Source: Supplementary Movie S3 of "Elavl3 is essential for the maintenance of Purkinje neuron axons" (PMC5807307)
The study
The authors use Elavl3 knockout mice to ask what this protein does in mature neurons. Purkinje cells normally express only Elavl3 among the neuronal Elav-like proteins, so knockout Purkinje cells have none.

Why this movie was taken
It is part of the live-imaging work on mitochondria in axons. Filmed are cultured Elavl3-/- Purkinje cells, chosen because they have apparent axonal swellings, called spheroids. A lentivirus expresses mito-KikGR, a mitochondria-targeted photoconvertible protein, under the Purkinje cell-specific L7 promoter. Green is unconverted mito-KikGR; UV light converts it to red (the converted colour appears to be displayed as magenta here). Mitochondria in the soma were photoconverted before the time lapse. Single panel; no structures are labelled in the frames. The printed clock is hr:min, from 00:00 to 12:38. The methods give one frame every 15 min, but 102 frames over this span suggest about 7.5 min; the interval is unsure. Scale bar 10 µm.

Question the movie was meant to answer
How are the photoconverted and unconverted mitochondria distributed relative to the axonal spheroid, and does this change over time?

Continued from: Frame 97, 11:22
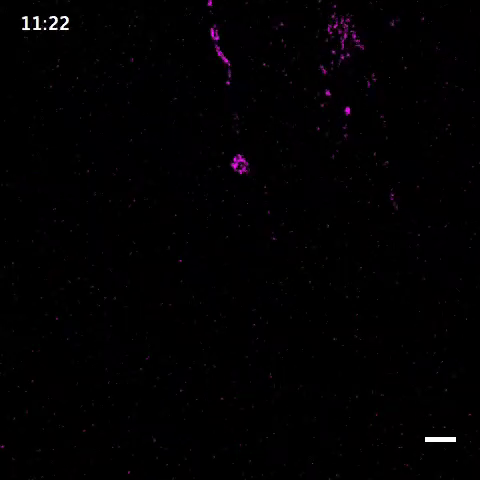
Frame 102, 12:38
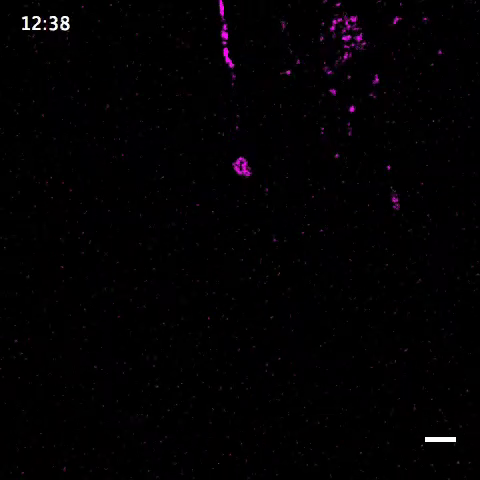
The spheroid holds a dense store of soma-derived mitochondrial protein to the end, while a trace probably gets past it. Converted mito-KikGR still forms a network around a dark core. Its signal steps up by about a seventh by 11:52 and then stays level; the soma and the axonal batch also brighten by 12:38, so part of this may be focus or display and the net gain is unsure. The small converted tail on its far margin persists. Specks dot the course beyond at 11:52, and the one about 25 µm out is seen again at 12:23 and 12:38. Averaged over the last hours, converted signal beyond the spheroid lies on the axon's path and weakens with distance, as slight leakage would give, though a small local conversion of residents is possible.

Upstream, mitochondria close the gap in the batch and make it denser, yet its front stays nearly 30 µm short. Only changing specks cross the gap, consistent with sparse supply from a docked reservoir.

The separate spindle-shaped thickening also carries converted protein by 12:38, so the rise is not confined to this axon. Overall, gradual filling with little onward passage favours retention, without showing that Elavl3 loss causes it.

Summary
Purkinje axons depend on motor-driven mitochondrial transport, docking and local turnover. Here mito-KikGR conversion gives mitochondria a traceable origin, although fusion can mix old and new protein. At 00:00 the soma holds mixed converted and unconverted protein, while the spheroid is packed with almost entirely unconverted mitochondria, so these probably predate the label. Separate converted spots appear in the spheroid from about 01:46, cluster by 03:17, and form a dense network by 09:06; by the end its converted signal is about ten times the early level. Its unconverted signal stays level throughout, and the two forms come to overlap through one network. The spheroid does not enlarge but narrows slightly, from about 7.5 to 6.5 µm, so arrivals probably fuse with residents and add to them; wholesale replacement is unlikely. Meanwhile the axon on the presumed soma side fills with strongly converted mitochondria, clearly by 04:33, but their front stays 30-35 µm away, near a bend, throughout. Brief excursions at 09:06 and 10:37 suggest sparse, stop-and-go supply. Beyond the spheroid, mitochondria stay mainly unconverted, with a weak converted signal along the path that rises from about 09:20.

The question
Partly answered. Converted protein is first in the soma and later also in the axon upstream of the spheroid; unconverted mitochondria first fill the spheroid and also lie beyond it. This changes: the spheroid becomes about evenly mixed by gaining converted protein without losing unconverted signal, while the far side stays mainly unconverted (converted signal about a quarter of unconverted in the nearest stretch at the end, and less farther out). The frames at 00:00, 05:18 and 09:36 show the shift, and the converted-only pass from 00:00 to 12:38 shows the gain most clearly. This favours entry with poor onward passage, not a complete block. Individual entries and exits are unresolved, the spheroid's link to the visible soma is not shown, and without a wild-type axon, loss of Elavl3 cannot be named as the cause.

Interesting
First, converted mitochondria gather at nearly fixed places 35 to 45 µm upstream from about 02:46 and stay there while the spheroid fills. Mitochondria in hippocampal neurons average about 0.6 µm/s when moving, though most are stationary at any moment (PMC2515853), so the remaining distance is a minute's run. Transport may be limited there too, by docking or altered microtubules. The stall is clear; its cause is not. Imaging every few seconds with a microtubule plus-end marker, in knockout and wild-type axons, would test this.

Second, the batch's ratio of converted to unconverted protein ends several times higher than in the visible soma, and converted signal rises in several places, including a separate spindle-shaped thickening. The axon may belong to another, more fully converted cell. Imaging light may also convert some protein, but the spheroid's steady unconverted signal argues against this as its main source. Confidence is low. Tracing the axon with a cell fill and imaging a cell without deliberate conversion would separate these.

Third, the spheroid gains converted protein at constant unconverted signal and without enlarging, and its mitochondria often ring a dark core. Fusion with residents is the simplest reading; stationary and moving mitochondria fuse regularly in fly axons (PMC4705540). Dense packing below the resolution limit, or new unconverted protein replacing what is lost, could look the same. Other contents may occupy the core, as in swollen Purkinje axons of Snx14-deficient mice, which accumulate lysosomes as well as mitochondria (PMC8310771). Confidence is high for the change, low for mechanism. Blocking fusion, a mitophagy reporter and electron microscopy would help.

